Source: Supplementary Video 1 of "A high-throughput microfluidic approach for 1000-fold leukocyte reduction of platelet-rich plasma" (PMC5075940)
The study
The authors design microfluidic devices by 'controlled incremental filtration', meant to sort blood cells by size in continuous flow, and test them on platelet-rich plasma (PRP) from healthy human donors.

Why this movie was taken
To show one design, the RS-7 device (nominal critical diameter 7 µm), in operation. Undiluted PRP with 3.6×10³ leukocytes per µL is driven through at 6.25 PSI. Leukocytes (WBCs) are stained with SYTO-16, a green fluorescent nucleic acid dye; platelets are unlabelled. The transparent PDMS device has a centre channel (300 µm wide at the inlet, 150 µm at its narrowest) flanked by two side channels. These begin as serpentine segments 22.8 µm wide and later run behind pill-shaped posts with 16 µm gaps. The image is on the left and explanatory text on the right; several positions along the device are shown. In the first view PRP flows from bottom to top. Frame interval and scale bar are not given.

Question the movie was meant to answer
Where do the labelled leukocytes travel at different positions between the device inlet and its outlets?

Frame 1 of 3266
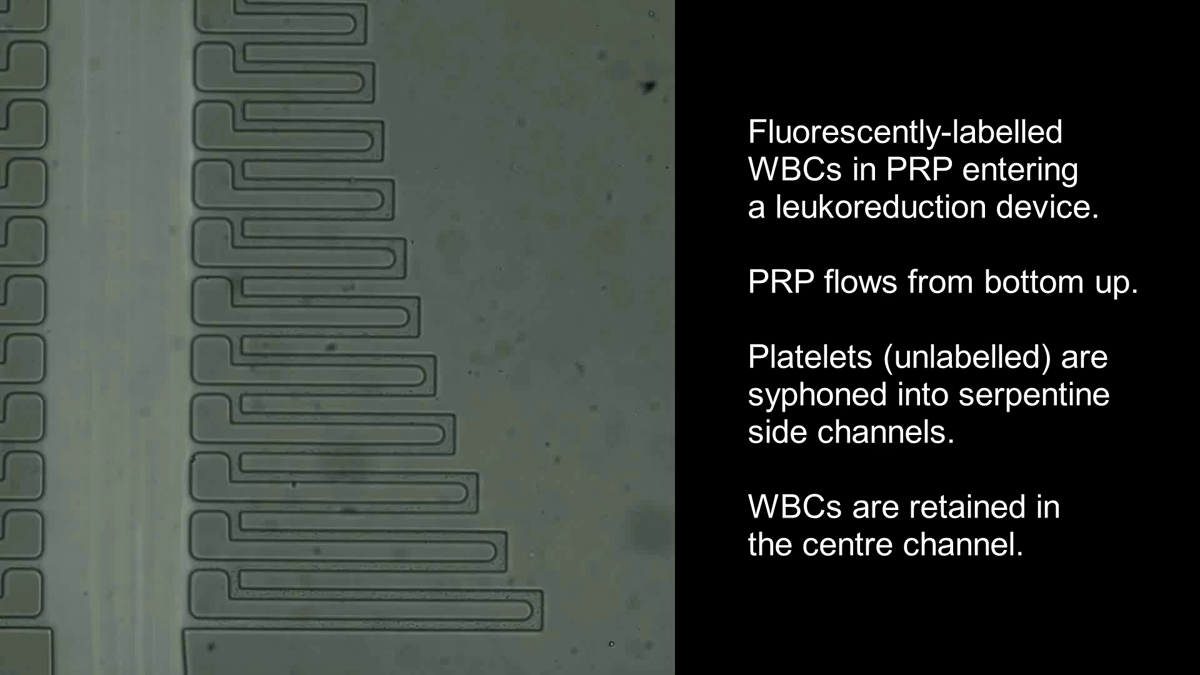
Human platelet-rich plasma is entering the device as a mixed suspension of many small platelets and far fewer, larger leukocytes. In general, resting platelets are discs about 2–3 µm across, whereas leukocytes range from small lymphocytes of about 6–8 µm to granulocytes and monocytes above 10 µm. The passages are wider than these cells, so this is not simple sieving: in devices of this kind the fraction of flow taken at each opening, not the gap width, sets the size cutoff (PMC9376077). Each opening draws off only a thin layer of plasma along the wall; platelets can have their centres inside that layer and follow it, while a larger cell's centre is kept farther out and it stays in the main stream. Platelets should leave in step with their plasma, so their number in the centre falls but their concentration hardly changes, whereas leukocytes are left in less and less plasma. The serpentine loops set hydraulic resistance, and they shorten downstream, which fits side channels that must carry progressively more fluid.

The suspension is probably already flowing, since lengthwise streaks fill the centre channel, as expected from cells blurred by motion. The brightest of these faint streaks are probably SYTO-16-labelled leukocytes, but single cells are not resolved and no streak enters a loop. Tiny specks inside the loops could be platelets or debris stuck to the device; one frame cannot tell. The test is whether labelled cells stay in the centre channel to its outlet; the smallest lymphocytes, near the 7 µm cutoff, are the likeliest to escape.

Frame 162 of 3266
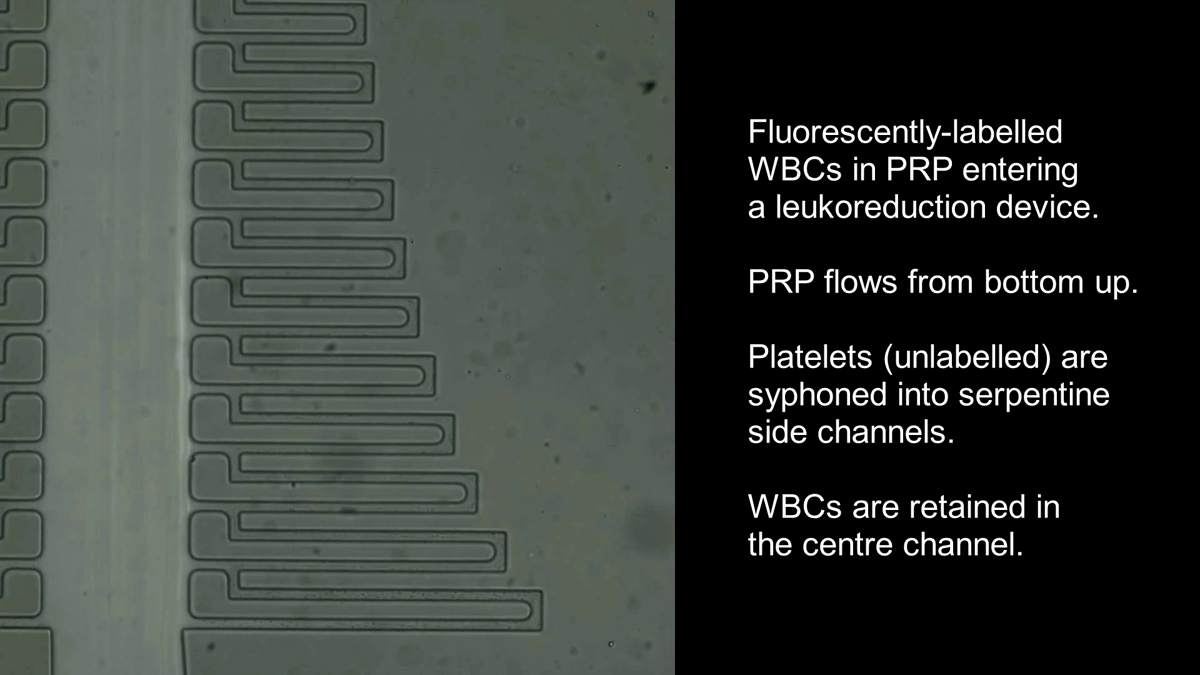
Leukocytes are probably being carried past the first side openings without entering them, including those travelling right beside the wall. The bright lengthwise streaks change lane and brightness over the interval, as expected for SYTO-16-labelled cells smeared by fast flow rather than a fixed pattern. Some run along mid-channel, but the strongest come and go beside one wall. In the current frame a bright streak hugs that wall past several consecutive openings; it was not there earlier, so it is a passing cell or group of cells and not the wall's own glow.

That near-wall path is the most informative here: a cell at mid-channel is never challenged, whereas one beside the posts meets each withdrawal directly. Its centre probably stays outside the thin layer being drawn off, so it is carried on to the next post. Slower flow at the wall also gives each cell more light per point, so the bright lane overstates how many travel there.

No comparable streak appears inside the loops, although weakly stained cells could be missed. The specks in the loops have not moved, so they are fixed to the device, and platelet entry is not resolved.

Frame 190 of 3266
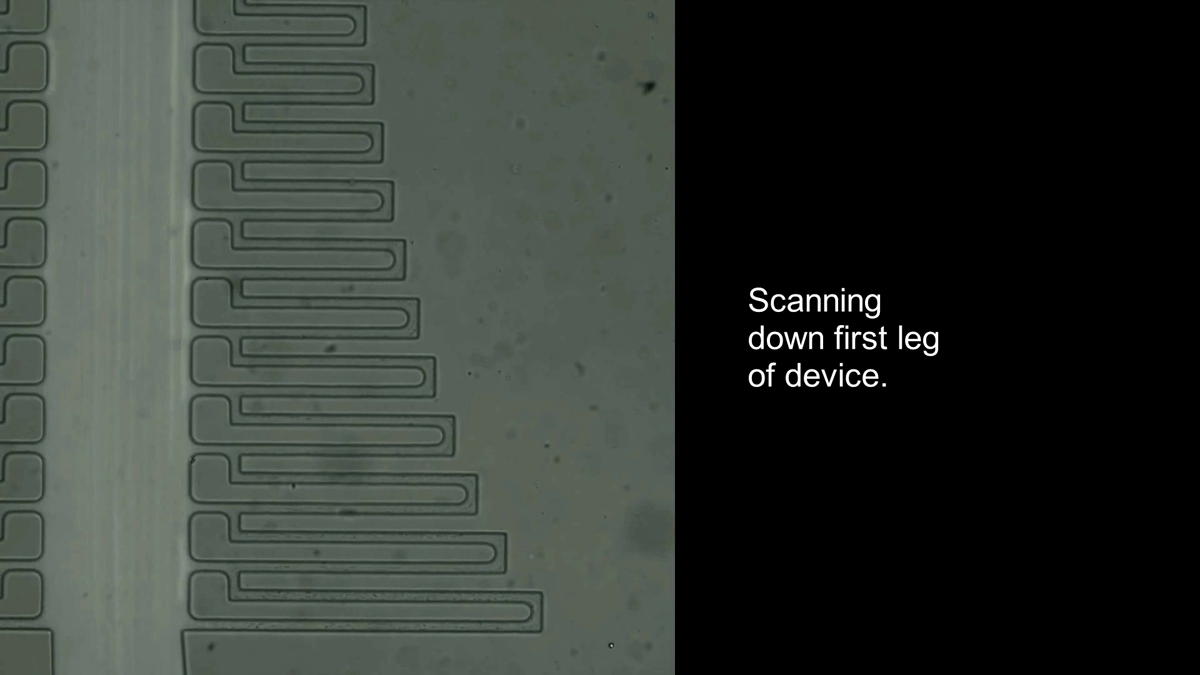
Leukocytes are still arriving across most of the centre channel's width, with their strongest lane beside one wall, and the side openings have not visibly re-sorted them. Fresh SYTO-16 streaks replace one another at mid-channel and beside both rows of posts, each probably one cell or a few smeared over several openings in a single exposure. That spread fits this early stretch, where each opening has removed only a little plasma; streamlines should shift outward as withdrawals add up.

The stronger lane was present at the very first openings, so it was probably inherited from the way the plasma enters the device, with slow flow at the wall making those cells brighter; it is not evidence of sorting. Its brightness comes and goes, and in the current frame a streak runs straight, slightly inside the wall, as expected for passing cells.

No streak visibly bends into a loop, consistent with retention, but individual cells cannot be followed and weakly stained ones could be missed. The caption announces a downstream scan, but the view is still the inlet, so the later openings remain untested.

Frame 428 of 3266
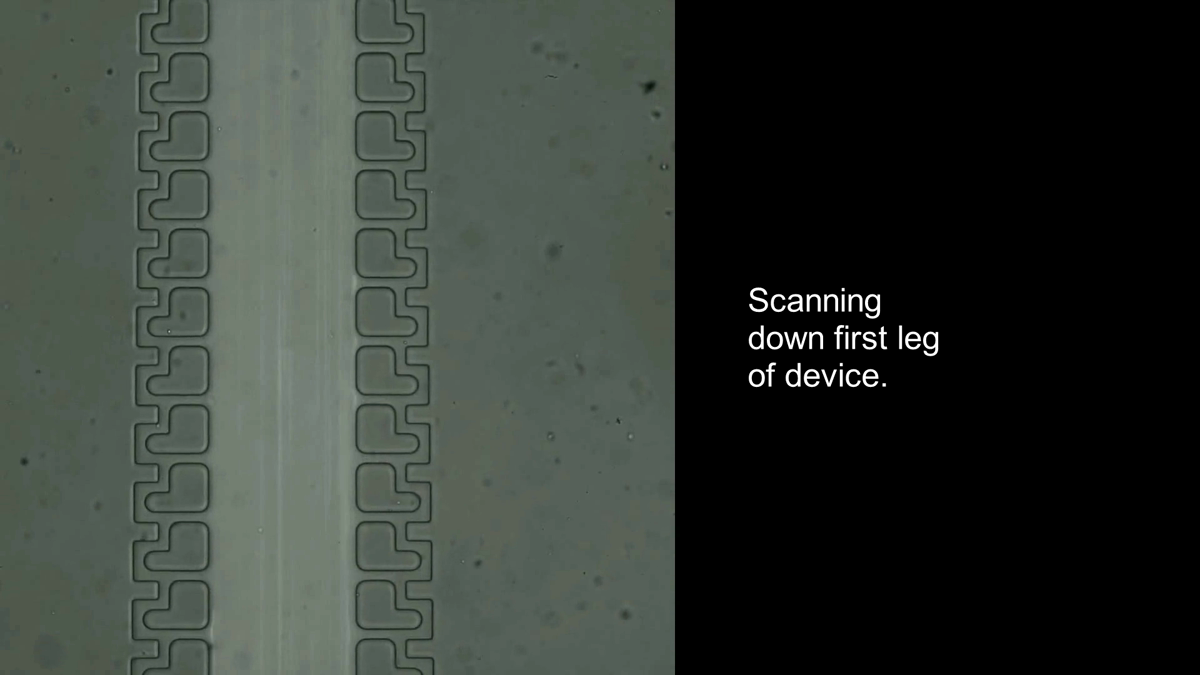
Leukocytes are still being carried along the centre channel after many more withdrawals, while the side channels have become much easier routes for plasma. The view has moved downstream, where the long loops have shrunk to short kinks, so their resistance is lower and each side channel can carry the plasma already collected plus a little more. Serpentines line both walls here, so withdrawal acts from both sides, and the centre channel is still about 300 µm wide, as at the inlet.

Along the way, one bright SYTO-16 streak ran straight past several openings just inside a wall, and others followed near mid-channel, where the clearest ones lie now. A cell so close to the wall yet not drawn in supports retention by size. The mid-channel streaks do not mean the cells are being focused inward, because other streaks keep passing beside the same wall that was brightest at the inlet. No streak bends into a side channel, although faint cells there could be missed. Sharp specks are probably stuck debris or platelets, not cells in fast flow.

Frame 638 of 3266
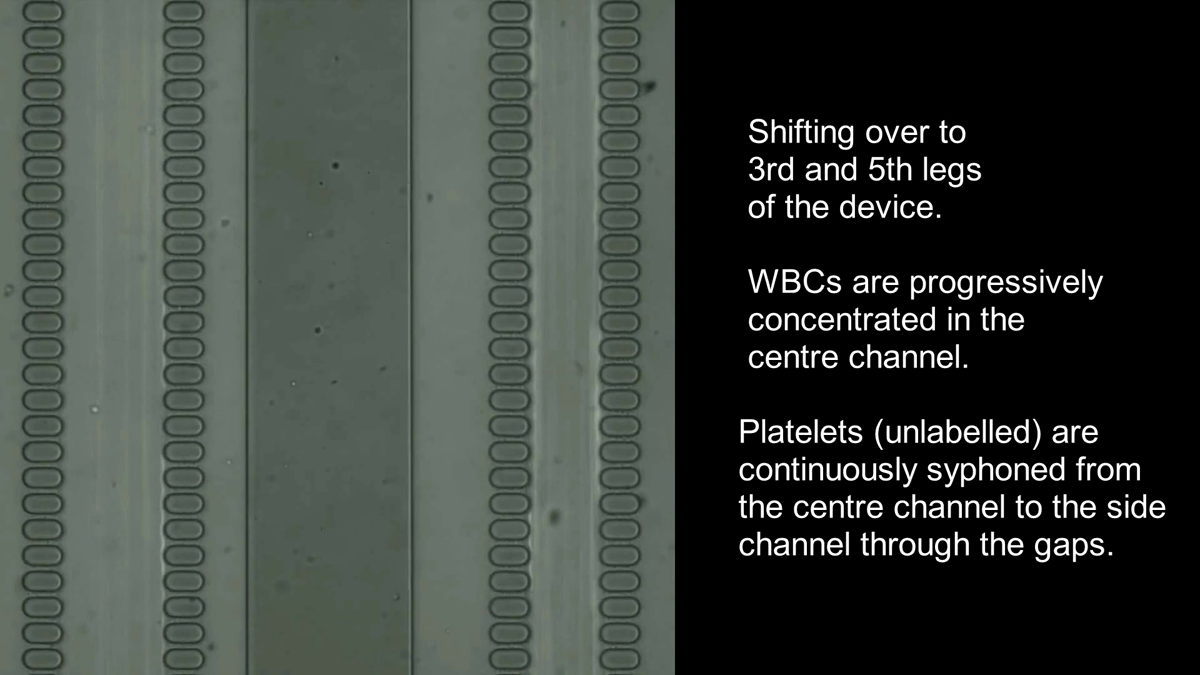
Leukocytes now appear to be travelling in a smaller share of the plasma, because much of the original stream has moved into the side channels. The view held on the first leg while streaks kept passing, then moved to two later legs, apparently the third and fifth. From one to the next, the centre channel narrows from about 210 to 150 µm while each side channel nearly doubles in width, as expected if plasma is transferred at every gap. Leukocytes that stay behind become more concentrated, although cells are not countable here.

The SYTO-16 streaks lie between the post rows, and the side channels show none. The 16 µm gaps would admit most leukocytes, so retention probably still depends on the thin layer withdrawn at each post. Brightness along one post row in the fifth leg suggests cells at the wall, though edge glow may contribute. Concentration does not require focusing at the midline, since cells crowded against the posts are retained just as well. Platelet siphoning is stated in the caption but not resolved.

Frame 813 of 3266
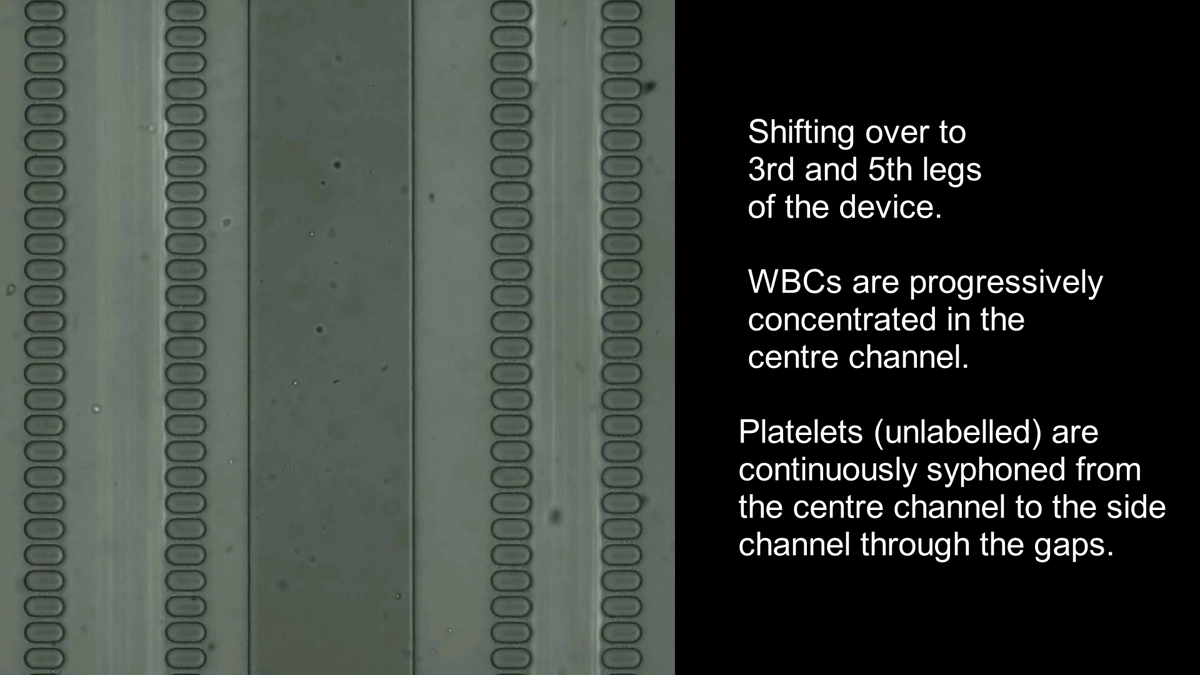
Leukocytes are still passing through the third and fifth legs, and in the fifth many now seem to travel right against the posts on both sides. This is what repeated withdrawal should produce: as plasma leaves through the gaps, the remaining streamlines shift outward and carry cells to the posts. There a cell's size probably keeps its centre beyond the thin layer being drawn off, so cells collect along the boundary instead of at mid-channel.

The view barely moved, yet SYTO-16 streaks along the post rows brightened and faded, on both sides of the fifth leg and along one row of the third. This makes passing cells a better explanation than edge glow. The third leg's one-sided lane resembles the one already seen at the inlet, so only the two-sided pattern of the fifth leg points to collection by withdrawal. Some wall streaks look slightly scalloped, perhaps as cells dip toward each gap and return. Others still run mid-channel.

No streak appears in the side channels, which supports retention, although a few dim or fast cells could be missed. Platelet transfer remains unresolved.

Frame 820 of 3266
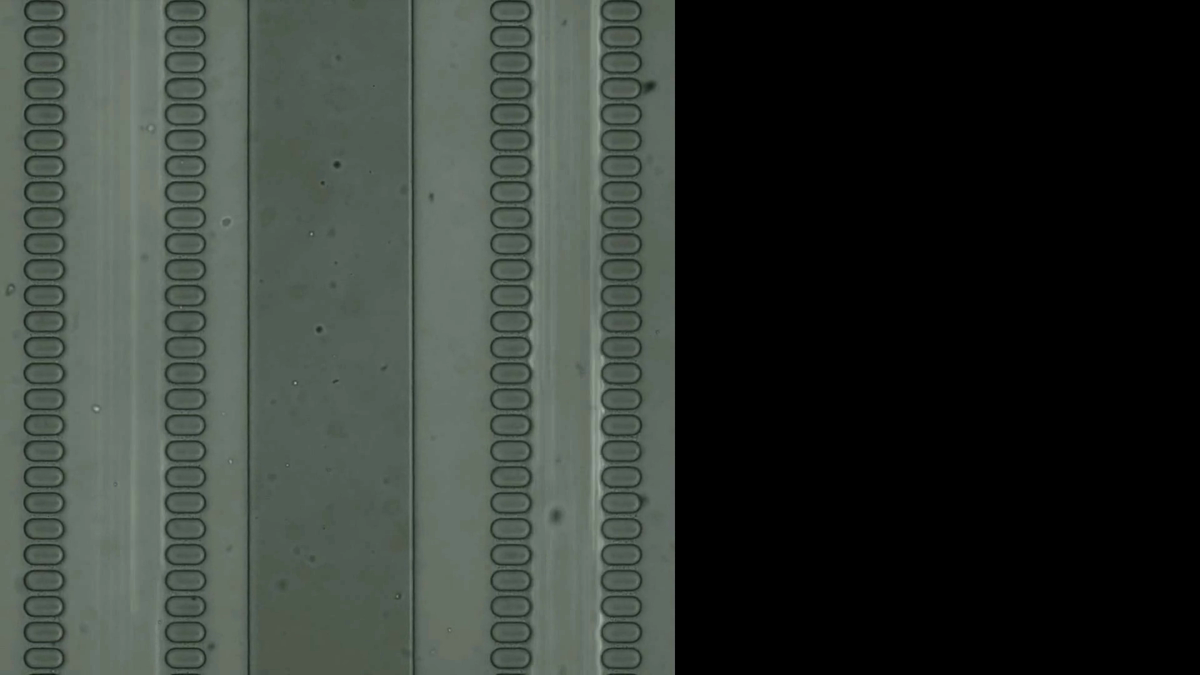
Leukocytes keep streaming through both legs with no visible change in how they are sorted. Over these seven frames the SYTO-16 streaks only rearrange: the bright line along one post row of the third leg fades while a streak farther inside that channel stands out, and in the fifth leg the bright stretches shift along both post rows. Such rapid turnover fits different cells passing, each crossing the view too quickly to follow, rather than cells stuck to the posts.

The fifth leg still shows the stronger signal beside the posts, consistent with cells collecting at the edge as more plasma is withdrawn, but two moments cannot establish a trend. The scalloped glints I read as cells dipping toward gaps could equally be their light catching the curved post ends, so that detail remains a guess. No streak appears in the side channels, and platelets remain unresolved.

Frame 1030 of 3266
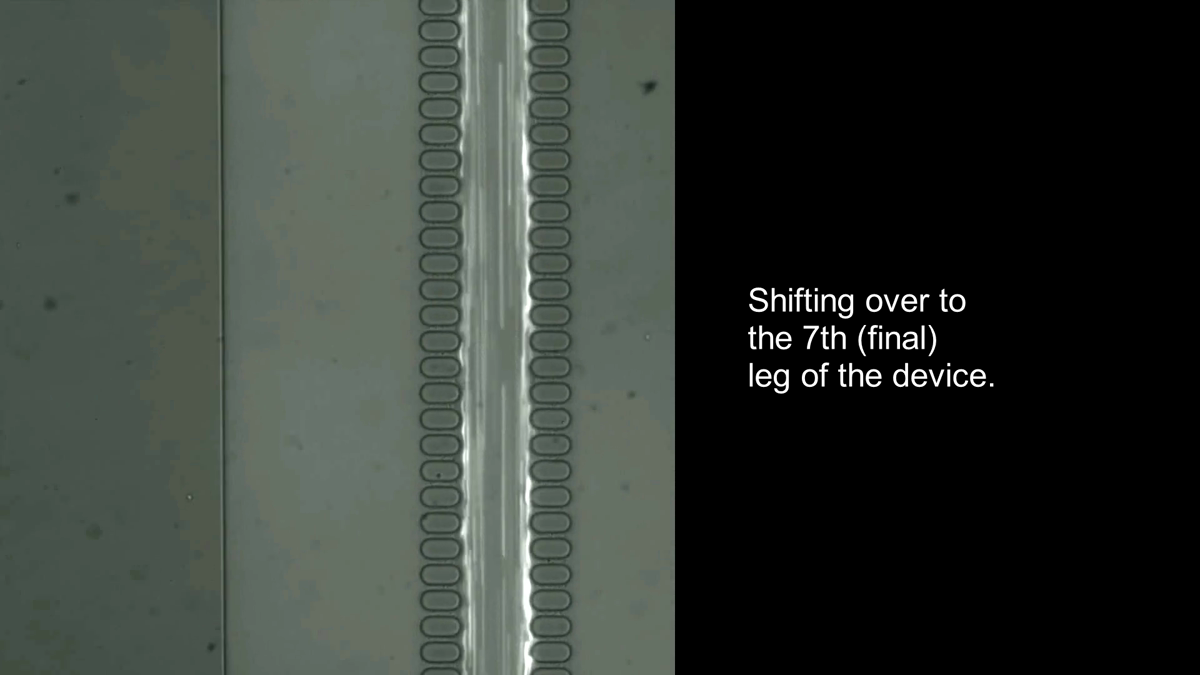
Leukocytes have become strikingly crowded by the seventh and final leg, the outcome expected when plasma is removed again and again while the labelled cells stay behind. The centre channel is no narrower than in the fifth leg, about 150 µm in both, but each side channel has widened from roughly 160 to more than 400 µm, and many SYTO-16 streaks now run between the posts, brightest along both rows. This third position strengthens the edge-collection trend I hesitated over earlier. Brightness is not a cell count, though: with less plasma left in a channel of the same width, the centre stream should slow, and several mid-channel streaks are now short enough to show both ends, so each cell gives more light per point.

The wall streaks undulate with the post spacing, swelling toward the gaps and changing from moment to moment. This favours cells dipping toward each gap and being carried onward over my alternative of light on the post ends, although both may contribute. The side channels show no comparable streaks, so most leukocytes appear retained; faint escapees and platelets remain unresolved.

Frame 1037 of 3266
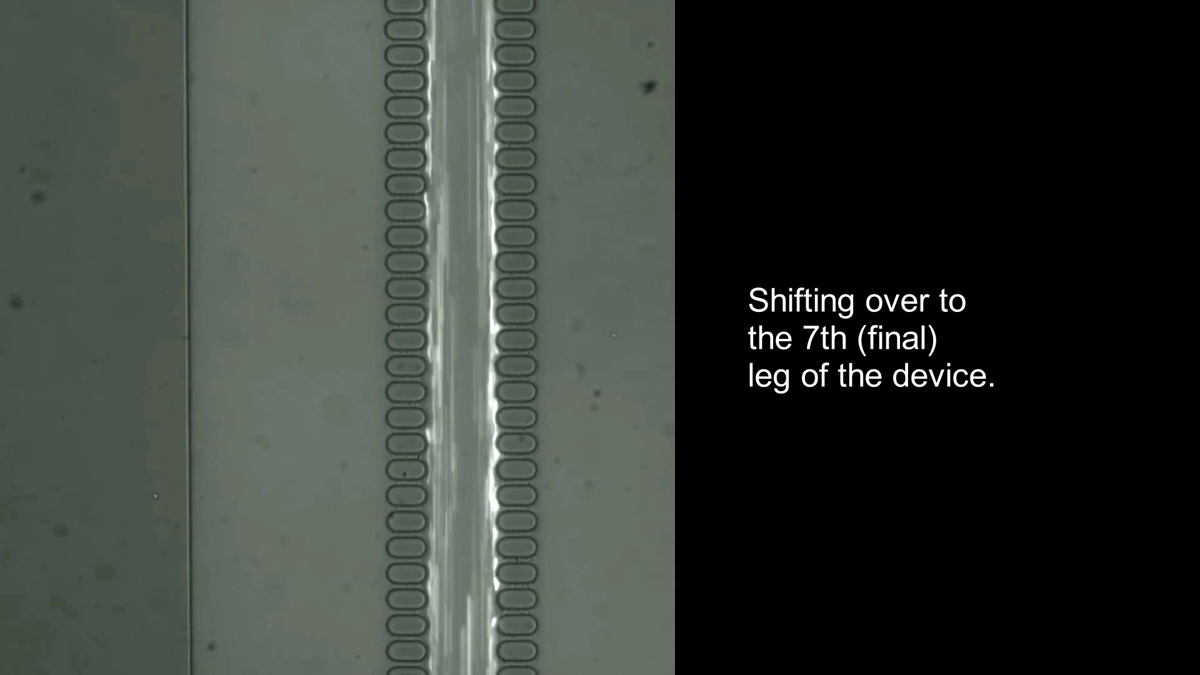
Leukocytes continue down the final leg crowded against the posts, with no visible change in sorting; the view only shifts sideways. The SYTO-16 streaks rearrange within the centre channel while the post rows keep their bright borders, as expected if passing cells keep replacing one another at the edge. The middle of the stream now holds few streaks, apart from one whose end is visible, which fits plasma loss drawing cells outward.

The clearest detail is that bright patches bulge toward individual gaps on both rows but stop at the mouth. This suggests that cells follow the plasma partway in, then are carried past the next post because their centres lie beyond the withdrawn layer. Individual cells are not followed through that motion, so it remains an inference.

One row is brighter than the other in both frames. That could reflect uneven delivery from the preceding turn, or simply chance. The side channels still show no streak.

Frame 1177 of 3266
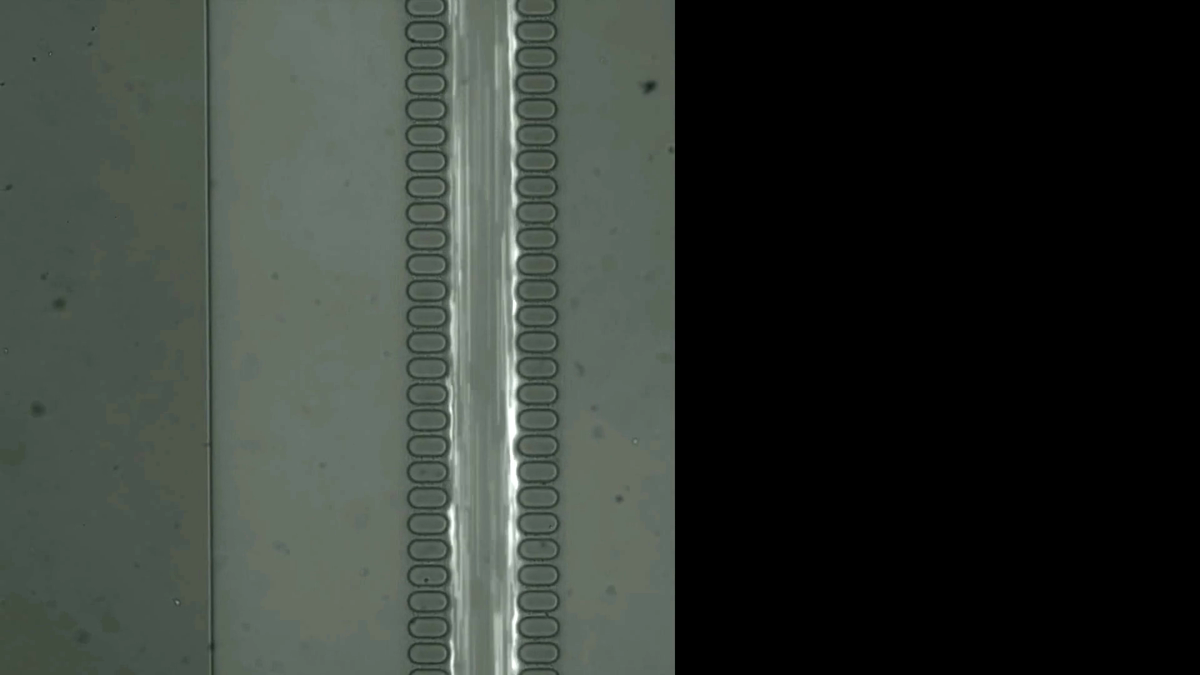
Leukocytes remain confined to the centre channel of the final leg, and sorting does not visibly change. What is new is a sideways sweep that brings both side channels into view out to their outer walls. Neither carries a SYTO-16 streak, so the earlier absence was not just a matter of seeing only part of each channel. Faint or unstained leukocytes could still be missed.

Each side channel is roughly three times as wide as the centre channel. If depth and flow speed are similar, most of the plasma, and probably most of the platelets, now travels outside the posts, leaving the leukocytes in a small remaining share. Platelets themselves are still not resolved.

Streaks keep replacing one another in mid-channel and along both rows, as expected for passing cells. The same row stays brighter through most of the interval, which makes my suggestion of chance less likely. Uneven delivery from the preceding turn, or slightly stronger withdrawal on that side, could explain it.

